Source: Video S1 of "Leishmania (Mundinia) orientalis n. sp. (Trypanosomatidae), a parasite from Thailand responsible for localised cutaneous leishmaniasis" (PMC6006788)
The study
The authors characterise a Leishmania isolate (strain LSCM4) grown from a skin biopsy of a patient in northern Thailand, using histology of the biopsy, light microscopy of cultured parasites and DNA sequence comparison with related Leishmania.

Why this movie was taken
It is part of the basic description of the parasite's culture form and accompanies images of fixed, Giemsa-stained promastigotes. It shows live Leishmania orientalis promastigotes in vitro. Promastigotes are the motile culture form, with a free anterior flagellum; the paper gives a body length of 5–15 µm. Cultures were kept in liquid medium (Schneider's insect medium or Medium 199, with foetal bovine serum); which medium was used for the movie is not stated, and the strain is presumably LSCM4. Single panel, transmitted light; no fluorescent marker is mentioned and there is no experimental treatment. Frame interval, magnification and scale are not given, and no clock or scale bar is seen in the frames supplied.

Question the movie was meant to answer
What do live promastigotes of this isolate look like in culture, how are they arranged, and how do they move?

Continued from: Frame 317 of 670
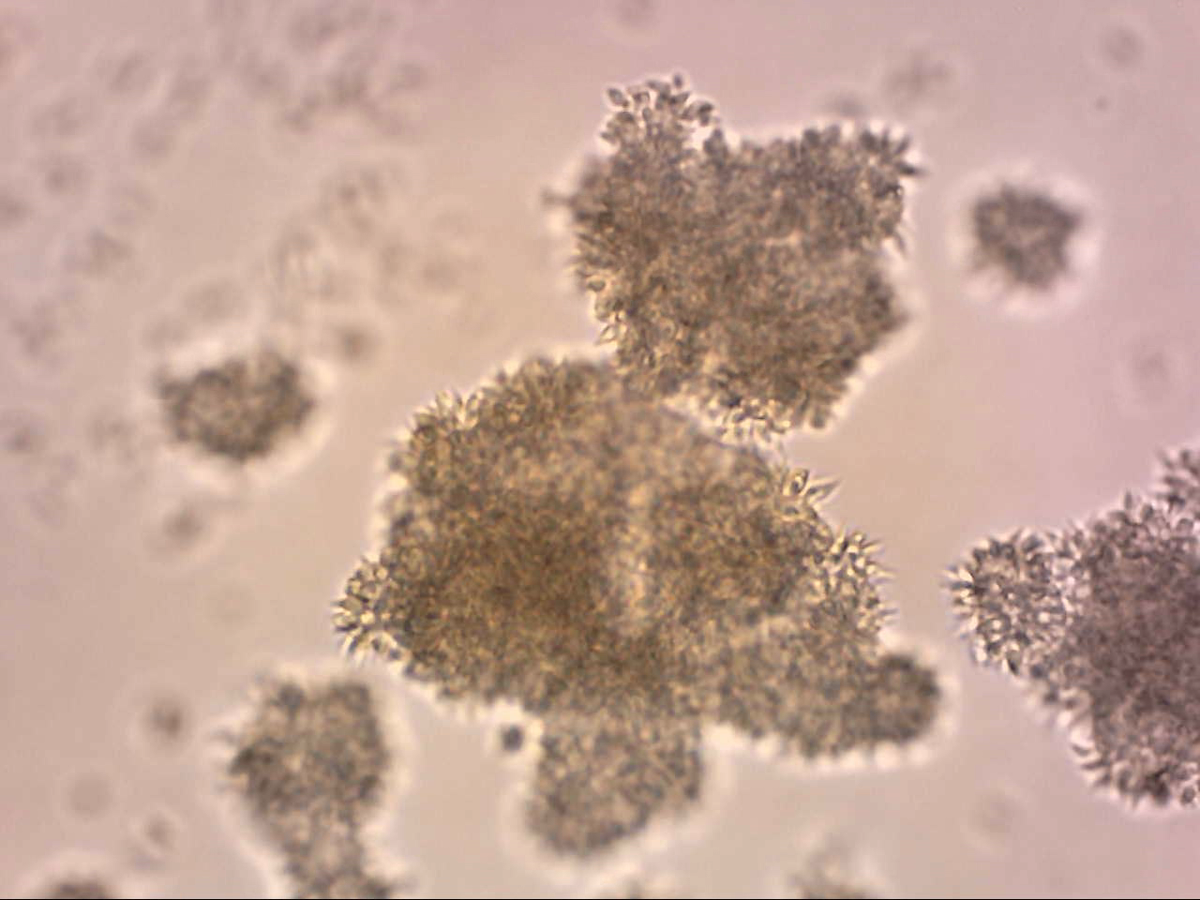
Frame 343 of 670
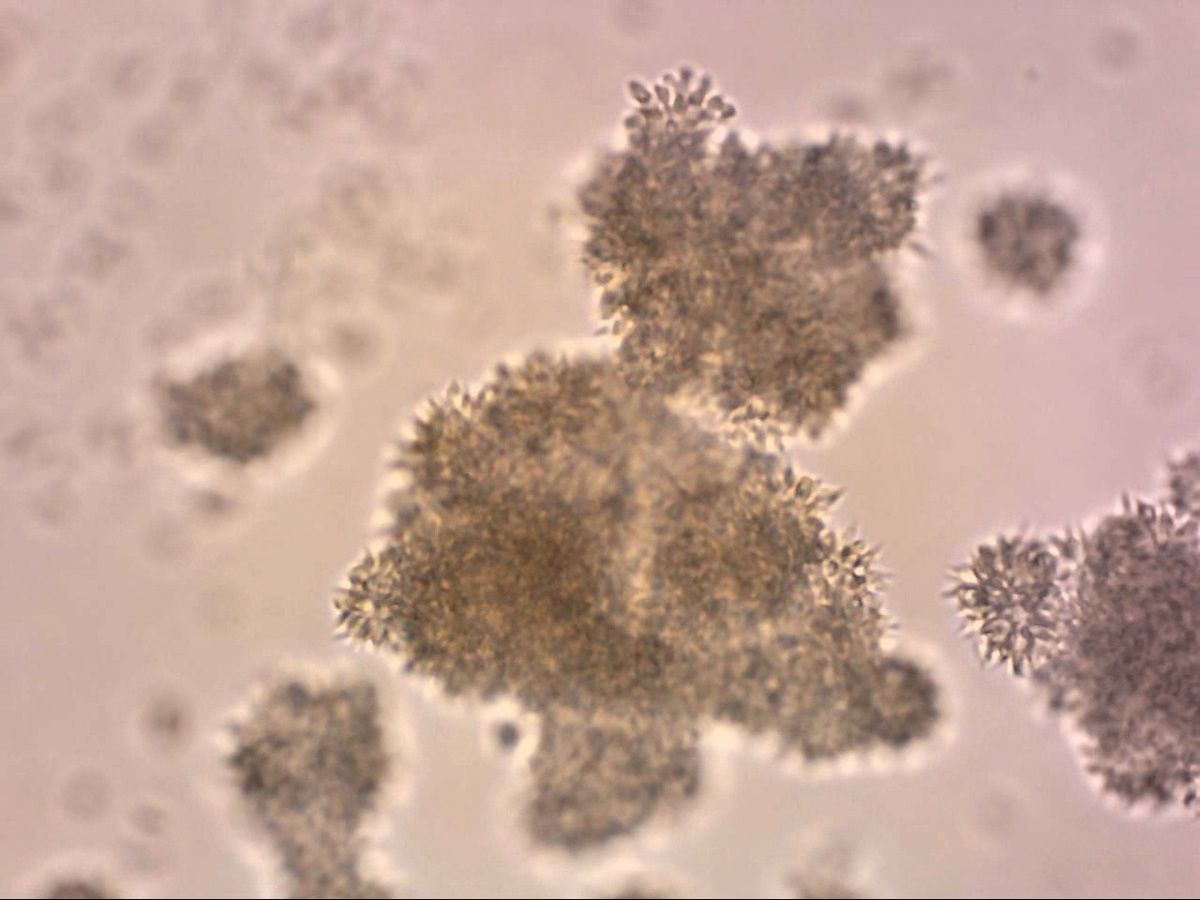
The upper mass is shifting as a cohesive but flexible body. Its top lobe moves sideways progressively and its outer corner follows by less, while its base stays against the central mass, whose flank cells hardly move. This differential movement goes beyond jostling in place and supports the two masses being separate groups in contact rather than one fused mass, although a loose joint remains possible. Summed flagellar beating could push the mass, but so could fluid movement or settling. A tiny particle nearby drifts the opposite way, so simple uniform flow is a poor explanation unless the two lie at different depths.

As the lobe moves, its jagged rim resolves into plump, petal-like promastigotes with rounded ends outward and narrower ends inward. This fits anchoring by the flagellar ends, although no flagella are seen; focus and tilting both probably contribute. The isolated rosette narrows further, as expected nearer its cap. No cell visibly joins or leaves a group.

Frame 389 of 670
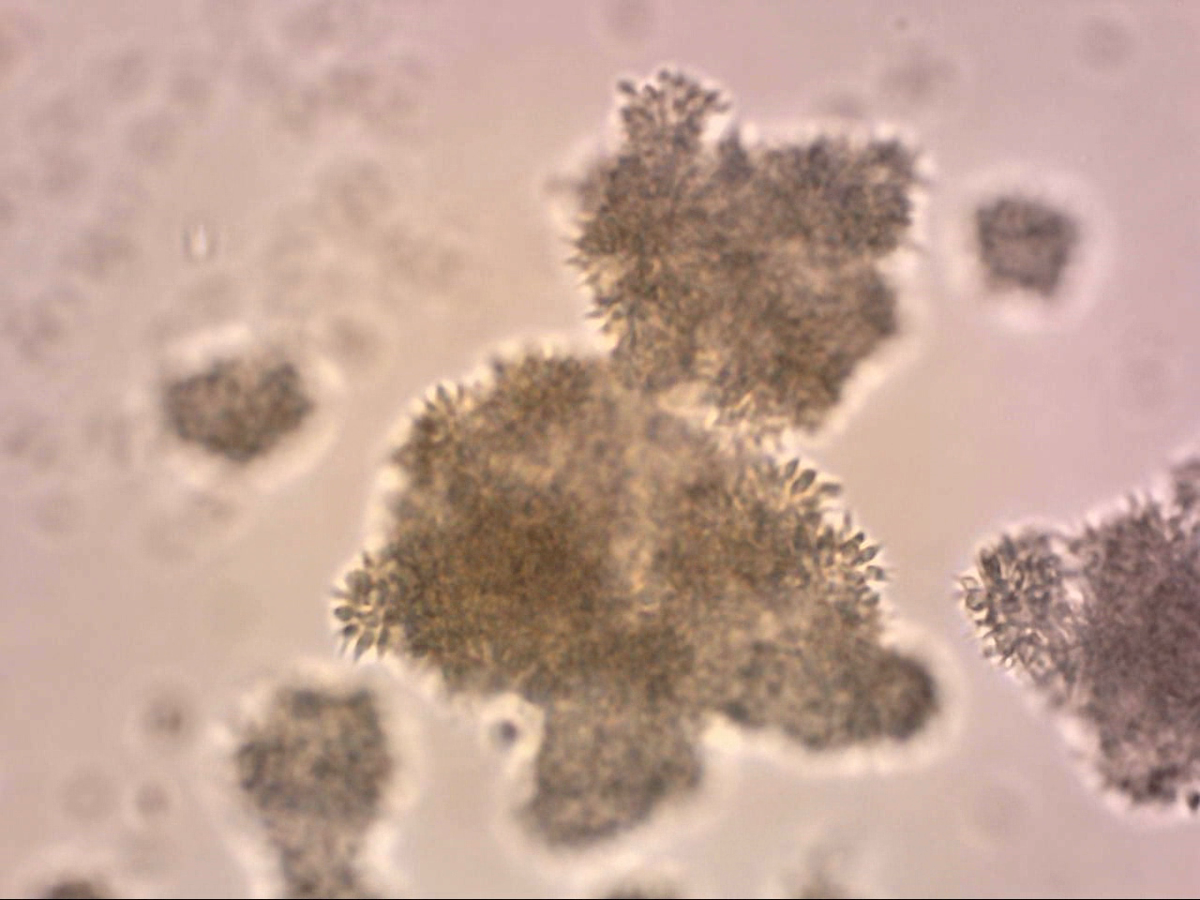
The upper mass now swings partly back: its top lobe returns by roughly half of its earlier sideways shift while its base stays beside the central mass. Nearby, the tiny particle drifts on in its usual direction throughout. A reversal under steady drift fits a flexible group recoiling or being pushed by its own flagella better than one simply carried by flow, though unsteady fluid movement and focus could contribute.

The promastigotes at the aggregates' rims show more of their form. Along the right flank and left tip of the central mass, bodies that looked bright and blurred become separate leaf shapes, broad in the middle and often tapering outward. The rounded outer ends described on the upper lobe are therefore not general; cell shape may vary, but tilt and focus also alter the apparent ends. Their outward fanning still fits anchoring near the flagellum.

The water between the left-hand rosette and the central mass is not still: a blurred dark body leaves the central mass's edge and moves toward the rosette, probably a promastigote. A pale, upright, elongated body also sharpens beyond that rosette as focus reaches its height, and its nature is not yet clear. No cell visibly joins or leaves a group.

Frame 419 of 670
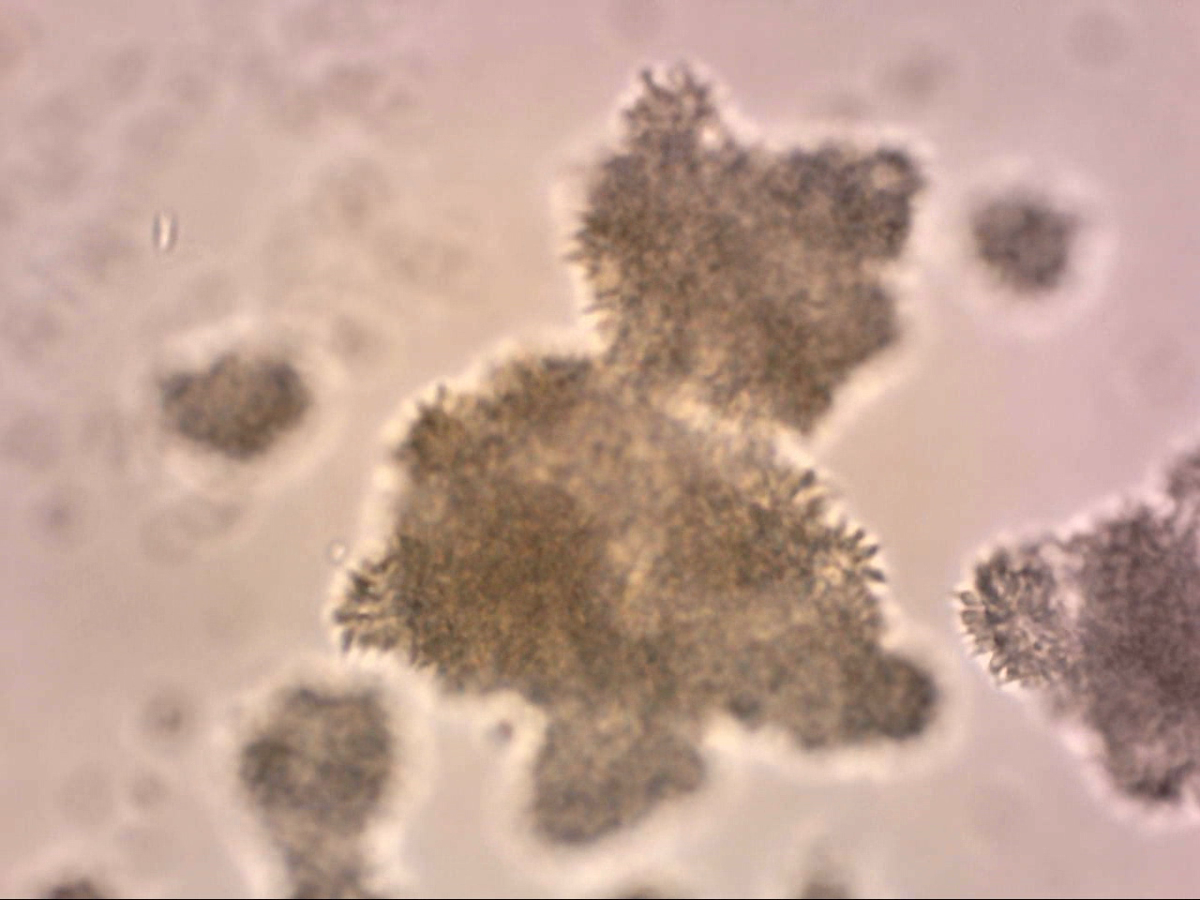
Above the settled layer, something moves fast enough to be a swimming promastigote. A blurred dark body appears beside the left-hand rosette, passes the slender upright body and leaves toward the culture's far left, covering about a body length every three to four frames. The slender body, drifting the same way, covers only a small fraction of that distance. The speed favours swimming, although faster flow at another height cannot be excluded. The slender body itself rocks slightly as it drifts.

The aggregates change position little, and the main change in them is in how the promastigotes at their rims are seen. At the left tip of the central mass, broad, separate leaf-shaped bodies give way to narrower, overlapping profiles while the tip stays in place. The upper lobe and the lobe on the right-hand mass likewise become finer and spikier. A further change of focus probably explains most of this, with tilting of anchored cells a possible contributor; it does not show cells changing shape. The isolated rosette blurs into a rounder disc, consistent with its lying lower than these lobes. A small round object sharpens beside the left tip, but its identity is unclear, and no promastigote is seen joining or leaving.

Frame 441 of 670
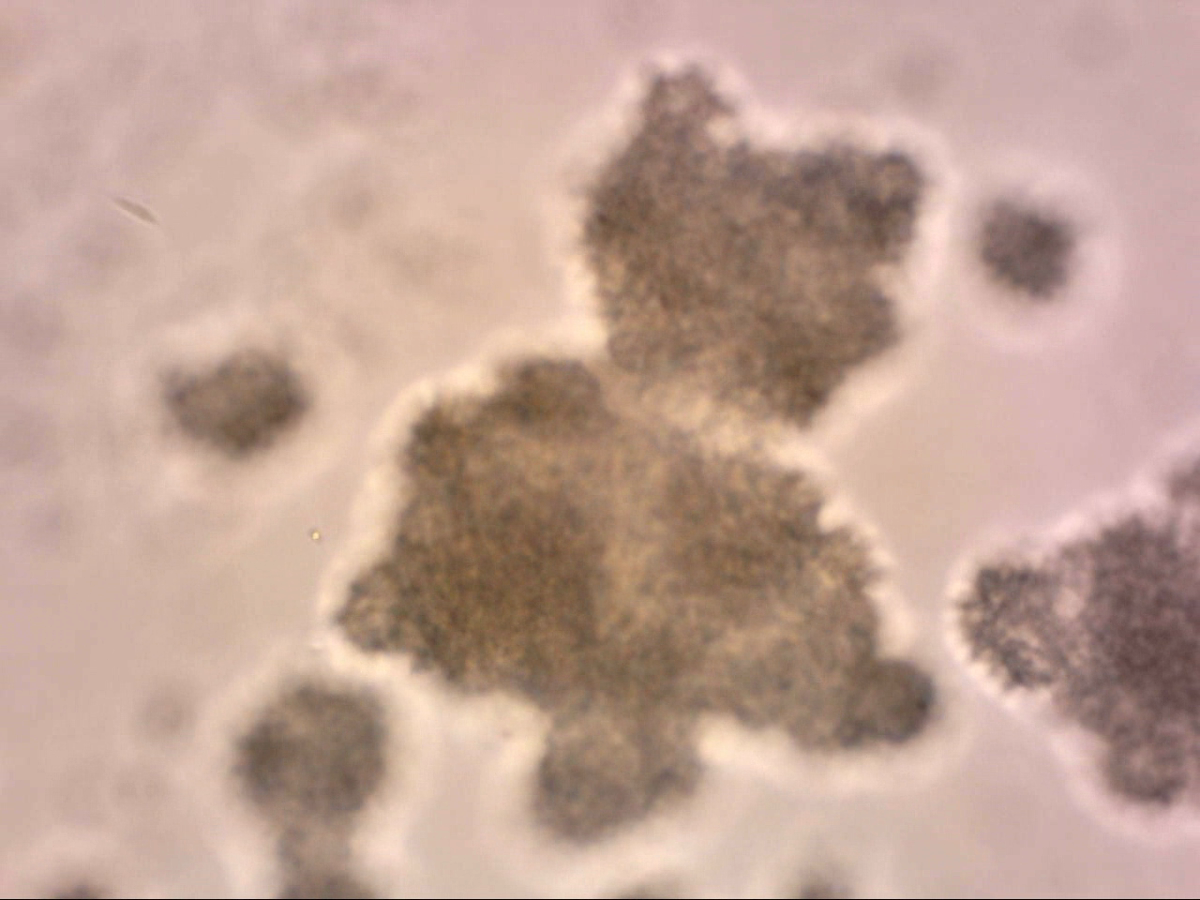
The slender body beyond the left-hand rosette is a promastigote: as it comes into focus, a thin flagellum appears at the end facing back toward the masses. The flagellum is curved and changes shape between frames, and the body rocks back and forth while turning from upright to oblique rather than swinging steadily. That fits a beating flagellum, although the direction of its waves cannot be read. The cell nevertheless moves away from the masses body-first. The small round object beside the central mass's left tip drifts in nearly the same direction at a similar rate, so it was not attached there. Shared flow probably supplies most of the travel, with beating adding the rocking.

The aggregates keep their places apart from a small sideways shift of the upper mass's lobe. Promastigotes along the masses' rims lose their separate outlines progressively, with the right flank of the central mass among the last to blur. The focus is probably passing above these rims, so the smoother edges do not mean that cells have retracted or fused. No group visibly merges or sheds cells, consistent with adhesion resisting this gentle flow.

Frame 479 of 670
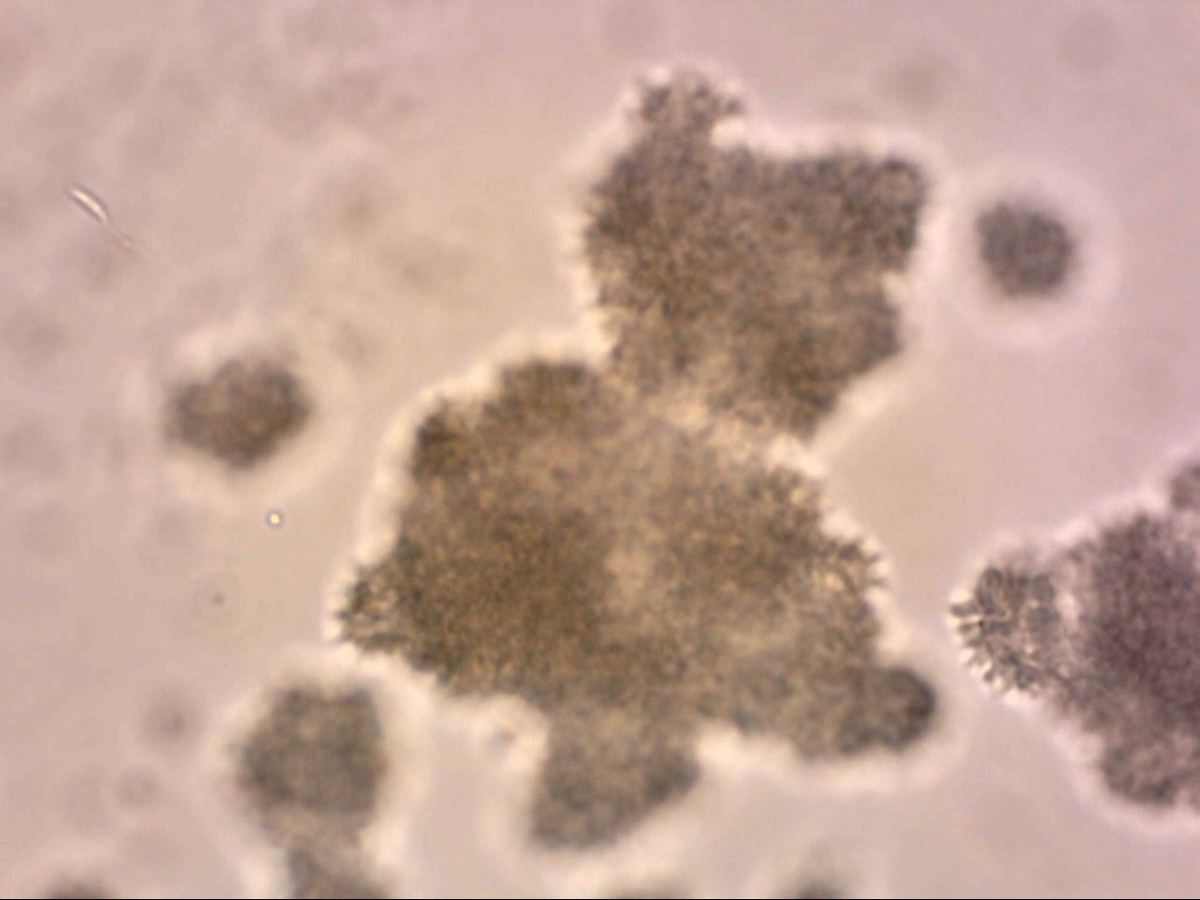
The drifting promastigote beyond the left-hand rosette keeps its flagellum trailing as it moves away from the masses. The flagellum is curved in some frames and straighter in others, so it is probably still bending, but the body now holds its oblique angle more steadily. Leishmania normally swim flagellum-first, so trailing the flagellum argues against swimming as the source of its travel. Its displacement roughly matches that of the small round object, and a fainter particle near that object heads the same way. The cell is therefore probably being carried by the fluid even though its flagellum works.

The aggregated parasites stay anchored in this flow. The lobe on the right-hand mass resolves, mostly late in the interval, into a fan of separate finger-like bodies pointing outward, and the left tip and right flank of the central mass sharpen with it. A return of focus explains this shared change and supports the view that the smoother rims did not reflect retraction or fusion. No group visibly gains or sheds cells.

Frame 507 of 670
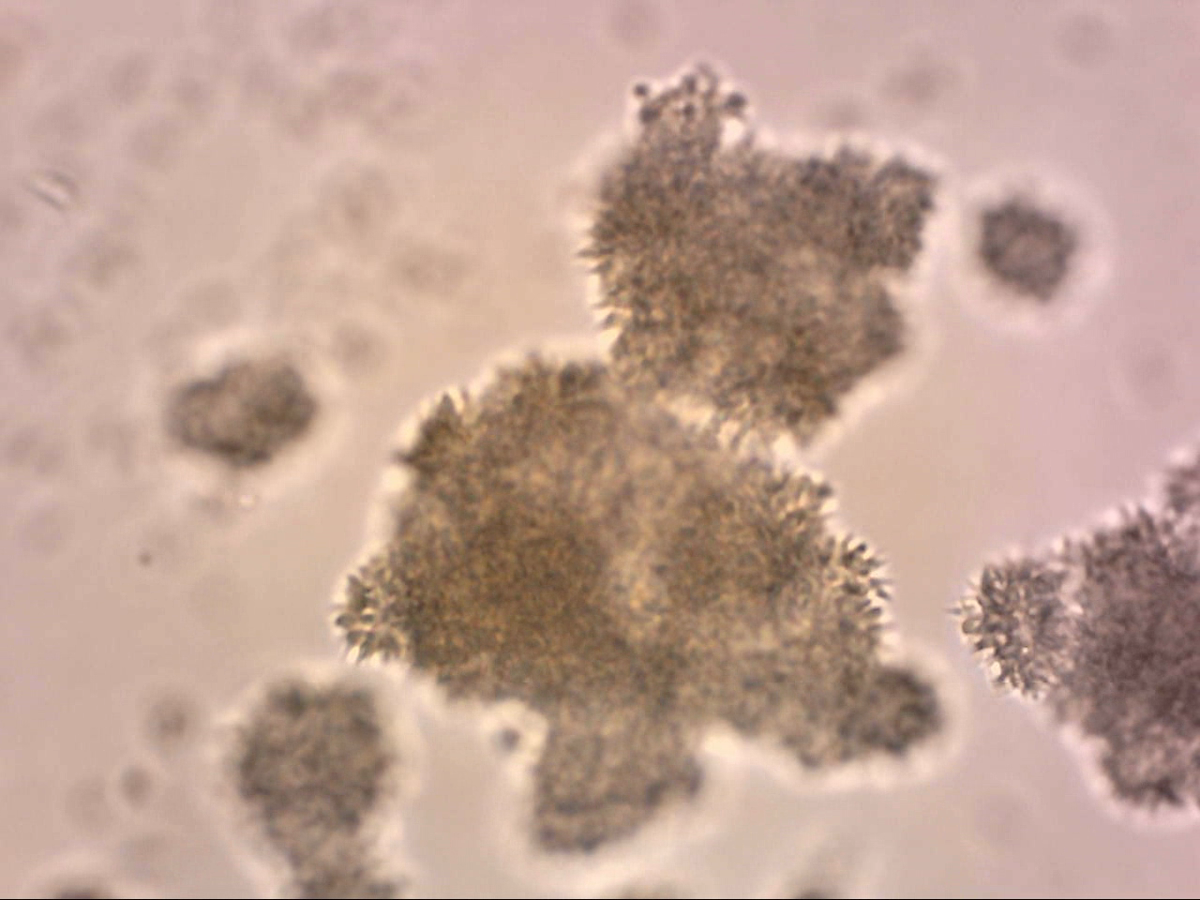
The aggregates stay anchored while the medium around them keeps flowing. The promastigote beyond the left-hand rosette and the small round object continue away from the masses on nearly parallel paths, still favouring carriage by fluid over swimming. The faint particle covers roughly twice their distance, so the flow is not uniform, probably varying with depth. The teardrop-shaped cell in the notch beside the central mass's lower lobe, still a blurred dark disc, has kept its place, so it is probably attached to the mass.

The rims keep resolving into pointed, outward-facing promastigotes: first at the left tip and right-hand lobe, then, late, as a tuft on the central mass's left shoulder and along the upper mass's left side. As shadows of settled cells also strengthen while the drifting promastigote blurs, the focus is probably descending and that cell lies above these rims. The same radial packing thus recurs at successive depths. Dark dots on the upper lobe are probably defocused bodies, though bodies seen end-on or rounded cells are possible. No cell visibly joins or leaves.

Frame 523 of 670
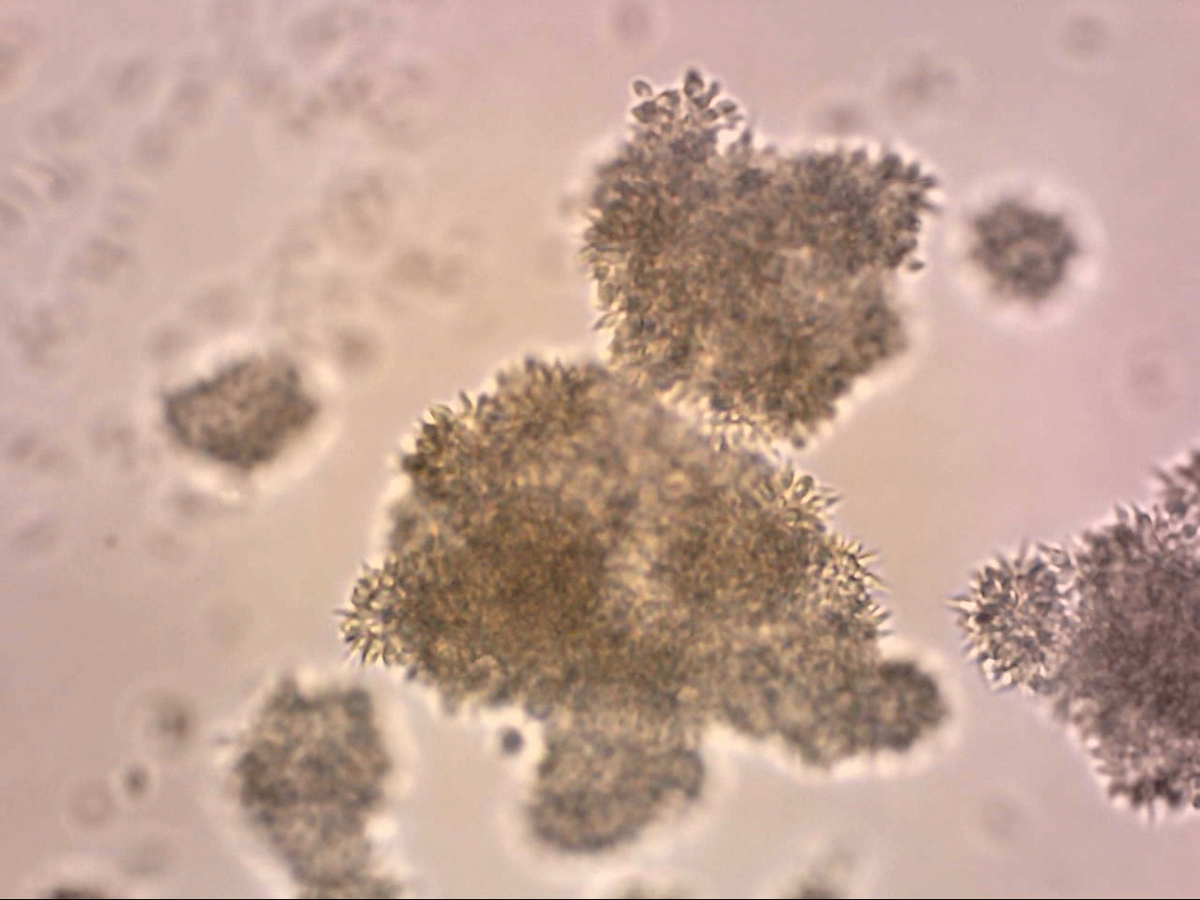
The aggregates' surfaces are covered with outward-facing promastigotes at level after level, so radial packing seems to be general rather than limited to a few rosettes. As the focus keeps descending, the tuft on the central mass's left shoulder opens progressively into separate leaf-shaped bodies, and pointed cells appear at the upper mass's far corner. Both masses also show bodies fringing the pale seam between them, which supports two abutting groups, though deeper joins may be hidden.

The dark dots on the upper lobe resolve, mainly late, into petal-shaped bodies, so they were defocused promastigotes and rounded cells are now less likely.

The faint particle keeps drifting away while the masses hold position, so adhesion still outlasts the flow. The teardrop-shaped cell in the notch darkens and sharpens in place as the focus comes down toward it, so it too resists the flow. The drifting promastigote is no longer distinguishable, probably through defocus. No cell visibly joins or leaves.

